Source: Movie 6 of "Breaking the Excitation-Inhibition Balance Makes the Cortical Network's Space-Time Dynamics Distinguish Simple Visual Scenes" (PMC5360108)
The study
The authors stain the exposed visual cortex of anaesthetised, paralysed adult female ferrets with a voltage-sensitive dye and image visual areas 17, 18, 19 and 21 together while simple scenes with a stationary or moving bar are shown.

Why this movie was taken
It maps one animal's response to a bright bar that appears 10.5° above the centre of the field of view at time 0 and moves down 21° at 25.4°/s for 825 ms. The hexagon is the field of a 464-channel photodiode array. Colour is the time derivative of the trial-averaged dye signal: green, yellow, beige and red are significant increases (net excitation); blue to black are significant decreases (net inhibition); light blue is not significant. Scale values are ×10⁻⁶. Magenta lines are borders between the numbered areas. The yellow clock is in ms from stimulus start (about −100 to 800). The bar direction is taken from the caption; nothing in the frames shows it. No scale bar.

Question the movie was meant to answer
Where and when do net excitation and net inhibition appear across the four areas, and how do they change over time?

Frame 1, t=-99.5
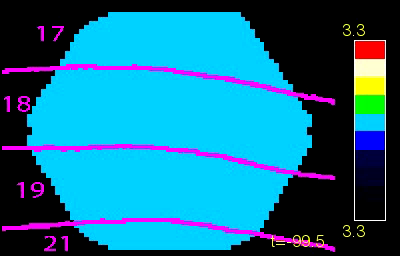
The ferret's visual cortex is waiting for a stimulus, its four areas showing no net change in membrane potential that survives trial averaging. Areas 17, 18, 19 and 21 lie side by side under the array. Each holds a map of visual space, and work in ferrets places the vertical midline of the visual field near the 17/18 and 19/21 borders, so one bar should engage separate sites almost together. Retinal signals reach cortex through the thalamus, then spread through local, horizontal and feedforward and feedback connections among excitatory pyramidal cells and inhibitory interneurons.

The dye sits in cell membranes and reports population voltage, mostly from dendrites and axons in the upper layers. Its time derivative asks which way that voltage is moving: a rise means net excitation, a fall means net inhibition or waning excitatory drive. The experiment tests how these alternate when a bar appears and moves down, displacing its retinal input across each map.

At −99.5 ms every part of all four areas is at the non-significant level. The neurons are probably not silent: even under anaesthesia cortex has ongoing fluctuations, but they are not locked to the stimulus, so averaging cancels them. This is the baseline for later responses.

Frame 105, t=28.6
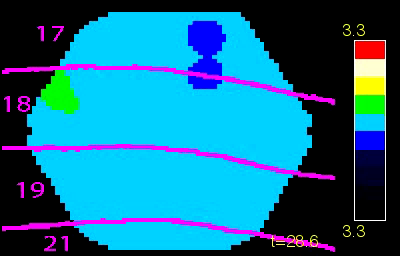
The cortex shows its first significant changes within 30 ms of the bar appearing, and they are weak, local and opposite in sign. A fall comes first, in area 17 and at the 17/18 border by about 16 ms. Only from about 24 ms does membrane potential rise, in a small part of area 18 near the opposite end of the imaged strip. Both reach only the first significant step, and areas 19 and 21 stay at baseline.

The falls probably start too early for retinal signals to have crossed the thalamus, so residual ongoing activity that averaging failed to remove is likelier than interneurons answering the bar. The rise is early too: in 14 ferrets shown the same stimulus, the dye signal about 1 mm lateral to the centre's representation first rose at 84 ms on average (PMC3691547). Area 18 in carnivores receives strong input from fast-conducting Y cells, so a fast thalamic volley is possible, and smoothing in time could advance it, though area 17 shows no matching excitation. Sites that persist and grow would favour a stimulus-driven response.

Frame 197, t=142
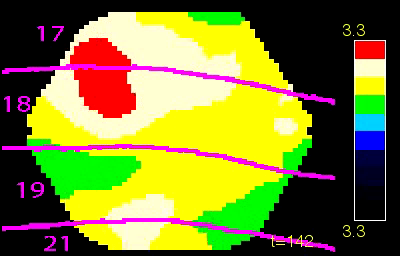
The cortex now responds to the bar at two sites, then depolarises throughout the imaged field. The early rise in area 18 persists, strengthens and crosses into 17, so it was stimulus-driven. The isolated decreases shift and vanish by 85 ms, making residual fluctuation likelier than sustained inhibition. A second site starts in area 21 by about 43 ms and grows across the 19/21 border, matching two maps driven by one bar.

The 19/21 site starts some 20 ms later but overtakes, passing the top of the scale by 85 ms and 17/18 only by about 110 ms (their black cores are probably off-scale increases, not inhibition). Feedforward drive from 17/18 could start it, but strong recurrent amplification or input of its own probably steepens it. Weaker excitation spreads ahead along the strip, covering nearly all of the four areas by 122 ms; horizontal axons and feedback probably carry it beyond the direct thalamic input.

By 142 ms the 19/21 rise has slowed while 17/18 stays strong. The 17/18 peak has shifted inward and strong excitation reaches along the border, well ahead of a bar that has moved only about 3.6°. In other ferrets shown one moving bar, a similar depolarisation runs about 8° ahead of its representation (PMC3691547).

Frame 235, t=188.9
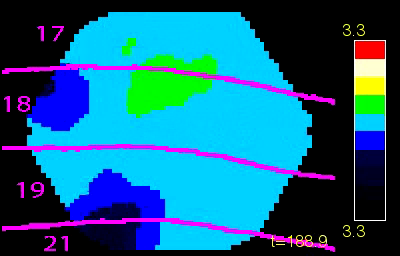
The cortex ends its first depolarisation and begins to reverse, in areas 19/21 before 17/18. Significant rise shrinks across all four areas within about 40 ms. Area 21 starts to repolarise by 167 ms, and by 189 ms a deepening fall spans the 19/21 border where the response had been strong. Area 18 follows between 182 and 189 ms, at the end of the strip where its excitation began.

Much of the field is now non-significant, which probably marks a plateau near peak voltage rather than a return to rest, since it follows a rise with no matching fall. The last net excitation lies farther along the 17/18 border; weakening from the trailing side fits the bar's movement, now about 4.8°.

Recruited interneurons could drive the falls, but so could waning thalamic drive as the bar leaves, or synaptic depression. The earlier reversal in 19/21 allows feedback to shape the later fall in 18, but order alone cannot show it.

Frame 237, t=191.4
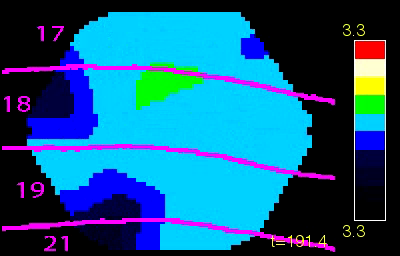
Area 18 is swinging quickly into net inhibition and beginning to catch up with areas 19 and 21. In 2.5 ms the steeper level of decrease grows from a speck to much of the responding site, while the weaker surround just crosses into area 17 and extends toward the 18/19 border. The 19/21 fall changes less, its steep core reaching slightly farther into 19. Most of area 19 between the two sites stays non-significant, so the falls look like separate local reversals rather than one wave crossing the cortex.

The bar moves only about 0.06° in this time, so its displacement alone cannot explain the speed. Recurrent inhibition overtaking fading excitation is probable, and much of the apparent spread may be neighbouring tissue crossing threshold as its voltage falls faster.

Net excitation at the 17/18 border shrinks further, so depolarisation is ending there too. A small new decrease in area 17, far from both sites, could be residual fluctuation.

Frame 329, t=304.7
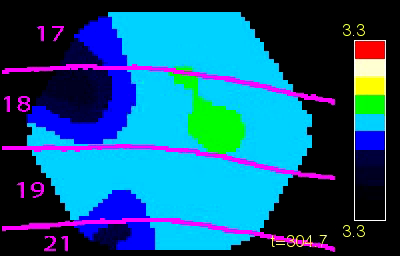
The cortex repolarises broadly, then starts a second, local depolarisation farther along area 18 while its first sites keep falling. By 211 ms net inhibition has deepened, the last 17/18 excitation has ended, and weak falls join across area 19, though the steep cores stay separate. The far decrease in area 17 also grows into 18 and 19 before vanishing by 248 ms, so it was probably part of this repolarisation, not isolated noise as I suggested.

Net excitation returns at about 250 ms, as soon as the far fall has ended, in two spots of area 18: one beside the 17/18 border and a second farther along, nearer 19. They merge by 260 ms, reach slightly into 17 and 19 around 285 ms, then shrink toward the 18/19 border. Two starting spots argue against one front spreading from the first site. The bar has now moved about 7.7°, so this could be its advancing input, or horizontal and feedback drive ahead of it.

The 19/21 fall weakens, then partly deepens again. The 17/18 fall persists, its steep core strengthening and shifting inward; recruited inhibition behind the bar is plausible, but fading excitation would look similar.

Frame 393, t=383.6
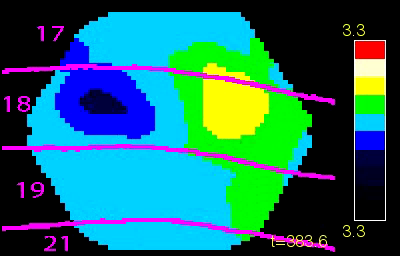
The cortex converts its weak second depolarisation into a strong one at the far part of area 18, while the 19/21 fall ends and the 17/18 fall shrinks. Until about 344 ms the falls grow: the 17/18 fall steepens and the 19/21 fall spreads into area 19. Excitation shrinks to a small spot in 18 near 324 ms, then regrows, steepens by about 352 ms, and from 376 ms its stronger core crosses into area 17.

The spot's survival suggests a persistent drive rather than noise. The bar has moved about 9.7°, close to the centre of view, so its arriving thalamic input probably adds to horizontal excitation; in other ferrets firing at the centre's site starts about 309 ms after this bar appears and peaks near 436 ms (PMC3691547).

Areas 19 and 21 are recruited about 120 ms after 18. Their excitation starts as a separate patch at the far end, by the 19/21 border, from about 374 ms and joins that of 18 by about 381 ms. A separate start fits a second map of the same bar, driven in parallel or by matched feedforward axons, better than excitation creeping across 19.

The 17/18 fall recovers first on its trailing side. The 19/21 fall lasted some 200 ms, so it probably reflects lost drive as well as inhibition.

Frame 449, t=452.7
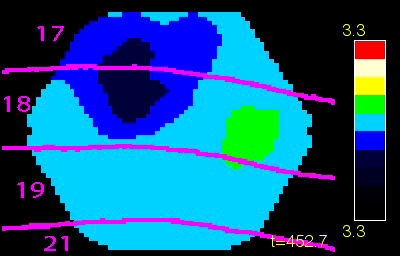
The cortex moves its second depolarisation farther along area 18, then lets it fade as a renewed net inhibition grows behind it. Strong excitation leaves area 17 by about 413 ms, reaches the far edge of 18 at the same time and clings there to 438 ms, the direction expected for the descending bar, which crosses the centre of view near 413 ms.

Areas 19 and 21 behave differently. Their weak excitation, present at the far end by 389 ms, grows back along the 19/21 border toward the trailing side until about 418 ms, against the bar's movement. Feedforward drive from a broadly excited 18 could recruit it late, but the backward growth is not what a simple map of the bar predicts; horizontal axons are plausible. Little of it lasts beyond 443 ms and only a patch at the 18/19 border remains by 453 ms.

The 17/18 fall first shrinks, its steep core moving inward, then between about 433 and 453 ms expands across the border through much of 17, partly from separate spots there. Some of that tissue was depolarising at 384 ms, so this is partly a new reversal. Recruited interneurons or feedback that engages them could cause it; withdrawal of excitation behind the bar could look the same.

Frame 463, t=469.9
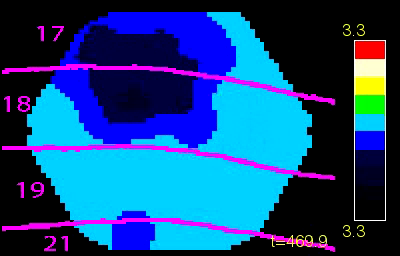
The cortex ends its second depolarisation and is now repolarising at two separate sites, as it did near 190 ms. The last net excitation, in area 18 beside the 18/19 border, dwindles and is gone soon after 462 ms. The 17/18 fall deepens more than it spreads: its steep core widens through 17 and along 18 within a slower-moving outer edge, and a still steeper centre appears in 18. The outer edge advances mainly along 18, touching the 18/19 border behind the lost excitation.

The bar moves only about 0.4° meanwhile, so recurrent inhibition, fading excitation, or both probably drive the acceleration.

Area 21 begins to fall by 458 ms and crosses into 19 by 468 ms, while the middle of 19 stays non-significant. This time the 17/18 fall, which has run on since the first cycle, enlarges before any fall in 21, so 21 is unlikely to trigger it. Net excitation, however, again left 19 and 21 first, by about 452 ms, so the order of the two sites is not simply reversed. Loss of feedforward drive from 17/18 could explain the later 19/21 fall, though both might share a thalamic cause.

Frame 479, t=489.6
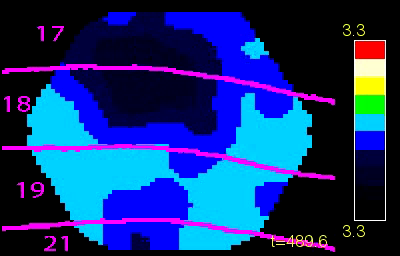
The cortex carries its second repolarisation into all four areas, and areas 17 and 18 now fall almost as one unit. The steepest fall starts in 18, appears separately in 17 by 477 ms, then joins across the border by about 487 ms. Two centres that deepen and fuse suggest matched sites in two maps losing drive together, probably coupled by reciprocal connections, rather than one wave leaving 18.

The weaker fall runs through 17 to the far end of the strip and dips into 18 by 487 ms, while its trailing edge in 18 hardly moves. In 18, almost nine-tenths of the newly falling tissue was still depolarising at 428 ms, so fading excitation is plausible there. In 17, excitation had nearly gone by then and about a third of the newly falling tissue had shown none in this episode, so spreading inhibition or lost subthreshold drive is likelier.

Area 19 is entered from both sides: the 19/21 fall grows and steepens in 21, and the 17/18 fall crosses the 18/19 border by 487 ms. A third, weak fall appears in far 19 near the edge of the field. Gaps remain, so reduced feedforward drive or feedback could link these sites, but neither is shown. The bar moves only 0.5° meanwhile.

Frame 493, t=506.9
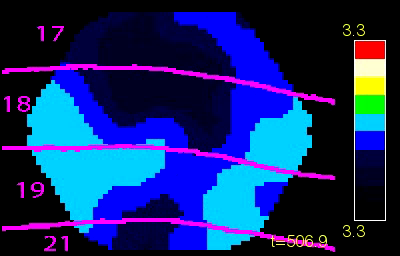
The cortex closes the gap in area 19, so net inhibition now runs unbroken from area 17 to area 21. The weak falls approaching from the 18/19 and 19/21 borders meet by about 497 ms, and their bridge then widens mainly on the side toward which the bar's representation has been moving. The steep cores stay apart, as when weak falls joined in the first cycle, which fits two linked sites better than one wave.

Area 21 repolarises faster: its steep core spreads, appears separately in 19 by 492 ms and fuses across the border by 497 ms. The matching advance in 18 is directional, a tongue reaching the 18/19 border by about 502 ms while the trailing edge hardly moves. This tongue and the bridge lie near the last excitation seen around 453 ms, so lost feedforward drive through 19 is plausible. Feedback or locally recruited interneurons could add to it; the bar moves only 0.4°, so its displacement contributes little.

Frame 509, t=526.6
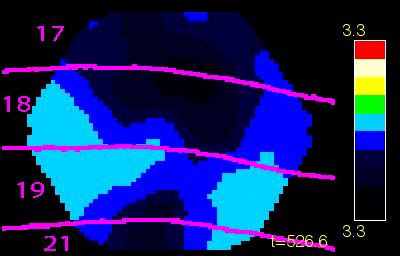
The cortex deepens its second repolarisation most around the 17/18 border, and the fall now reaches the far end of area 18. A steeper centre appears in 18 beside that border by 512 ms, lengthens in the direction the response had been moving, and reaches into 17 by 522 ms. Most of the weakly falling band in 17 steepens by 517 ms, and the trailing edge in 18 still hardly moves.

The far end of 18 does not fall behind one smooth front: a tongue of weak decrease enters it by 512 ms, and the remaining gaps close by 527 ms. That looks like tissue crossing threshold at slightly different times. Nearly all of it was excited near 428 ms, so waning drive is plausible, with recruited interneurons probably adding to it.

The bar is now about 2.9° below centre, yet no area shows renewed excitation; its input may lie beyond the array, or inhibition may outweigh it. The 19/21 core widens only moderately but deepens, a steeper centre growing to about a third of the visible part of area 21, so both sites are gaining strength together. A separate weak fall in 19 vanishes by 522 ms, probably a fluctuation.

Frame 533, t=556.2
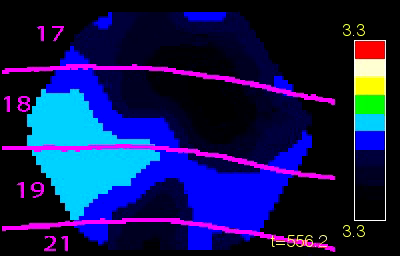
The cortex extends its second repolarisation toward the far end of the strip, while the trailing side of area 18 begins to level off. The steepest fall around the 17/18 border enlarges in both areas and lengthens through 18 toward the 18/19 border. Ahead of it, much of far 18 steepens between about 536 and 541 ms, first beside area 17, then progressively toward area 19, where a thin steep strip forms by 556 ms.

The far gap closes in 21 by about 541 ms and in 19 by 556 ms. All this lies ahead in the bar's direction of travel, yet the bar, now 3.6° below centre, evokes no net excitation. Fading of the excitation seen near 428 ms remains plausible, but horizontal axons recruiting interneurons could add suppression ahead of it; voltage alone cannot separate them.

The slight trailing retreat in 18 suggests membranes there are settling at a new level. In 19/21 the core mainly extends deeper into 19, consistent with continued coupling to 17/18.

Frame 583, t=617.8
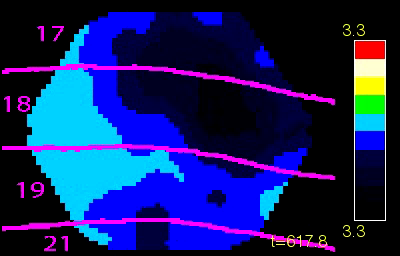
The cortex brings its second repolarisation to its greatest depth near 581 ms and its widest extent near 596 ms, when almost nine-tenths of the field is falling, then levels off, with areas 19 and 21 easing faster than 17 and 18. By 566 ms much of the gap in 19 steepens almost at once, joining the 17/18 and 19/21 cores that had stayed apart. This broad steepening suggests shared loss of drive or shared inhibition more than a narrow travelling front. A second steep centre also forms farther along the 19/21 border by 581 ms, on the side toward which the bar's representation has been moving.

Trailing 18 and 19 fall again from about 571 to 600 ms, so the levelling I noted in 18 was not yet settled. Between 608 and 618 ms the steep fall in 19/21 collapses to small remnants, and non-significant tissue reaches trailing 17 and 21. The steepest 17/18 fall shrinks mainly into 18, farther along the bar's path.

The bar is now 5.2° below centre, still without net excitation. Slowing probably means membranes are nearing a new level as inhibition or drive loss runs its course; 19/21 also finished first in the previous cycle.

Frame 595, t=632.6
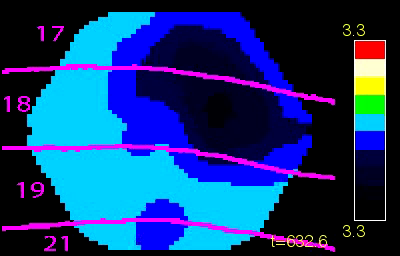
The cortex finishes repolarising through most of areas 19 and 21, and the two sites separate again while 17/18 continues to fall. The steep decreases of the 19/21 site disappear by about 625 ms, leaving in 19 only the shrinking fringe of the 17/18 core beside 18. The weak bridge across 19 then narrows and breaks by 628 ms, leaving only a small patch across the 19/21 border. The bridge was late to form and breaks before either site is spent, which supports two linked local responses, with weaker, probably shared suppression between them. Its abrupt break may partly be tissue crossing the significance threshold.

The 17/18 fall slows more gradually, easing at its trailing side and at the far edge of 17, while the steepest core shrinks within 18. This contraction from several sides looks more like a local process running down than a front following the bar, now about 5.6° below centre. Inhibition probably wanes, or lost drive reaches a new balance, earlier in 19/21. With no net excitation appearing, non-significant tissue is probably holding its lowered voltage rather than recovering.

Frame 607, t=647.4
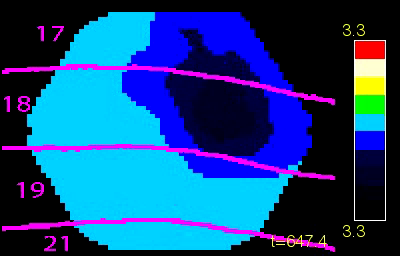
Area 18 becomes the last strong holdout of the second repolarisation, as areas 19 and 21 stop falling where they meet. The patch across the 19/21 border shrinks and is gone by 640 ms, leaving area 19 falling only beside 18. A trailing remnant at the 18/19 border splits off by about 638 ms and disappears by 642 ms.

Areas 17 and 18 also slow down, but unequally. The steep fall retreats through much of 17 and from the far end of 18, while the steepest centre in 18 fades by about 645 ms. The two areas deepened almost as one unit but are recovering at different rates, so local inhibition or intrinsic recovery probably adds to any shared loss of drive.

The weak outer edge retreats mainly on the trailing side, whereas the steep core contracts from several sides. The bar moves only 0.4°, to 5.9° below centre, so a decaying response is likelier than a front following it. No excitation returns, so most membranes are probably settling at a lower voltage.

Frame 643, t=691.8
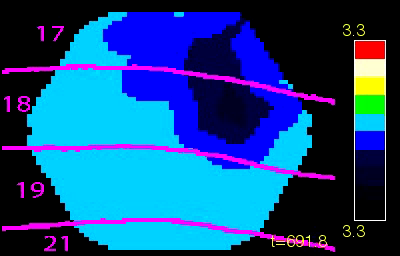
Areas 17 and 18 now part ways: 18 keeps levelling off while 17 begins to fall again. In 18 the steepest centre, still present within the steep core, contracts throughout, the far end stops falling between about 684 and 692 ms, and the fall in 19 retreats to a thin strip beside the border. In 17 the steep fall first pulls back toward 18, then from about 677 ms regrows away from it, reaching the outer edge of the imaged field by 692 ms. Weak decrease also re-enters trailing 17 from about 670 ms, so 18 was not the lone holdout I described.

This spread runs partly backward against the bar, now about 7.1° below centre, so it is not a front following the stimulus. Locally recruited interneurons or delayed loss of feedback from 18 could cause it, though ongoing fluctuation left in the average is possible. Areas 19 and 21 otherwise stay non-significant, and no excitation returns.

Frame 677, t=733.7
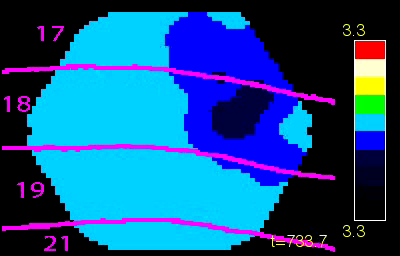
Area 17's renewed fall proves brief, leaving area 18 again with the last strong net inhibition. The steep fall in 17 pulls away from the outer edge of the field by 699 ms and shrinks toward 18, then all but disappears between 726 and 734 ms. In 18 the steepest centre is lost by 714 ms and the remaining core contracts slowly. The regrowth in 17 was therefore not a lasting split from 18, and residual fluctuation or a short burst of local inhibition now looks likelier.

The weak fall shifts along the bar's path. Trailing 17 and 18 level off, last along their shared border, while tissue at the far end of the 18/19 border falls again by 714 ms and reaches the outer edge by 726 ms. With the bar 8.1° below centre and still no excitation, horizontal recruitment of interneurons could suppress this flank, but waning drive would look the same. Leading and trailing edges behave differently, so simple uniform decay is not enough. The rest of 19 and 21 stay non-significant.

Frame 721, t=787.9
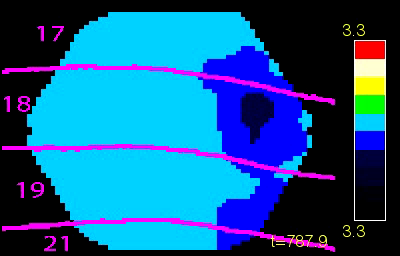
The cortex revives its net inhibition at the far end of the strip, rejoining the two sites there while the trailing side settles. Area 21 begins to fall again by about 736 ms, reaching into 19, and by 753 ms a weak band along the outer edge of 19 links it to 18. In 18 the steep core also grows again toward 19 by 753 ms, with a faint steeper centre beside area 17, so its contraction was not as steady as I described. After about 761 ms it shrinks, as 17 stops falling from its outer edge inward and the trailing edge of 18 advances along the bar's path.

The paired far sites fit two maps carrying one bar, now 9.5° below centre. Areas 19 and 21 fall here without a visible excitation just before. All of this part of 19, and nearly all of 21, rose near 400 ms and fell near 580 ms, so the new fall may be recruited inhibition or the last part of an unfinished return toward prestimulus voltage; a subthreshold rise, reduced drive from 18 or residual fluctuation also remains possible.

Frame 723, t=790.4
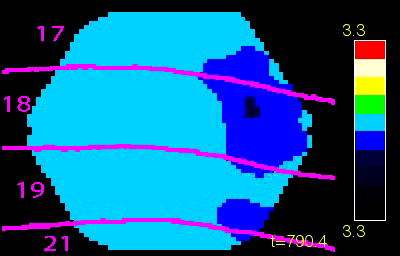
The cortex is easing its late net inhibition at both far sites at once, and they separate again. Within 2.5 ms the weak band along the outer edge of area 19 stops falling significantly. This leaves a thin fringe of 19 still falling beside 18 and an island across the 19/21 border, which has pulled back from most of 21. In area 18 the steep core loses its extension toward 19 and shrinks to a small remnant, while the trailing edge moves slightly forward. Area 17 hardly changes.

The connection across 19 again fails before either site is spent, as near 628 ms, supporting two linked local responses with weaker suppression between them. The bar moves only about 0.06°, so a shared waning of inhibition, or lost drive reaching a new balance, is likelier than a travelling front. A small, general slowing could break the band abruptly, since its tissue was probably near threshold. No net excitation returns, so these membranes are probably settling at a lower voltage rather than recovering.

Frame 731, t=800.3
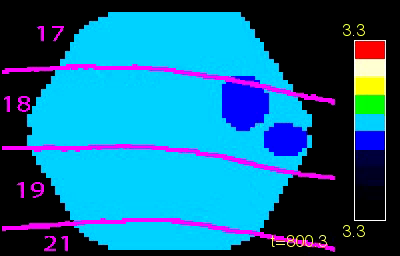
The cortex brings its late net inhibition close to an end, with areas 19 and 21 finishing before 17 and 18, as in both earlier cycles. The fall leaves 21 by 795 ms and the last island in 19 is gone by 798 ms. In 18 the steep core disappears by about 795 ms. The weak fall then narrows from several sides, pinches near 798 ms and splits into two patches: one where the core had been, the other at the far end near area 19. Area 17 levels off from its outer edge inward, keeping only a fringe beside 18.

The bar, 9.8° below centre, moves 0.25° and stays on until 825 ms, so neither its displacement nor its offset explains this collapse. Waning inhibition, or lost drive reaching balance, is likelier. Because 18 itself splits, breakage may reflect uneven threshold crossing, making it weaker evidence for separate sites than I suggested. Without net excitation, membranes are probably settling at a lowered voltage.

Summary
Visual cortex turns a moving bar into membrane-potential changes at two linked sites, along the 17/18 and 19/21 borders. Thalamic input probably starts them, and horizontal, feedforward and feedback axons and interneurons then shape them. No significant change precedes the bar. Area 18 begins depolarising by 24 ms and area 21 by 43 ms; 19/21 then overtakes, going off scale by 85 ms against about 110 ms in 18, and excitation covers nearly all four areas by 122 ms. Areas 19/21 reverse from 167 ms and 17/18 from 184 ms. While these sites still fall, a second depolarisation starts farther along 18 at about 250 ms, strengthens from 352 ms, recruits 19/21 separately from about 374 ms and ends soon after 462 ms. A second, broader repolarisation joins all four areas by about 497 ms and is deepest and widest at 581–596 ms. It retreats unevenly, with brief revivals in 17 (about 692 ms) and at the far end of 18, 19 and 21 (about 753 ms). By 800 ms only small patches remain, mainly in 18, and by 815 ms none.

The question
The movie answers this clearly for where and when membrane potential rises or falls, but only partly for inhibition. Net excitation comes in two episodes: at the two starting sites and then across all areas (24–194 ms), and farther along 18, with spread into 17, 19 and 21 (250–462 ms). Net decrease follows behind. Along 17/18 the centre of its steep part travels from 13% to 77% of the imaged strip between 206 and 748 ms, while the second excitation runs ahead of it, from 57% to 83% (253–445 ms). In the companion recording of an upward bar the fall travels the other way, so this order follows the bar, although the edges of the array distort the positions. A falling signal cannot separate synaptic inhibition from lost excitation or from return toward prestimulus voltage, non-significance can mean a plateau, and this is one animal's average.

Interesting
First, excitation returns farther along 18 by about 250 ms, well before the bar crosses the centre of view near 413 ms. Other ferrets show depolarisation about 8° ahead of a moving bar (PMC3691547), so it could prepare cortex, or reflect wide receptive fields. I am sure of the timing and unsure of the cause; stopping the bar at about 200 ms, and mapping receptive fields there, would test this.

Second, no net excitation returns after about 462 ms, although the bar keeps moving. The upward bar does evoke a late third excitation at the end of its path (about 556–748 ms), and in other animals firing about 1 mm past the centre's site peaks at 626 ms for a downward bar (PMC3691547). Late suppression is therefore not inevitable, and input beyond this array is plausible. Flashing stationary bars along the lower path, with intracellular conductance recordings, would separate these.

Third, net excitation leaves 19/21 before 18 both times (by 176 against 194 ms, and 452 against 462 ms), yet the second fall grows in 17/18 before it starts in 21, because the 17/18 fall never ended. Feedback from 19/21 could help end excitation in 18, but order alone cannot show it. Thresholds affect the order; more animals, unthresholded traces and silencing 19/21 would test it.

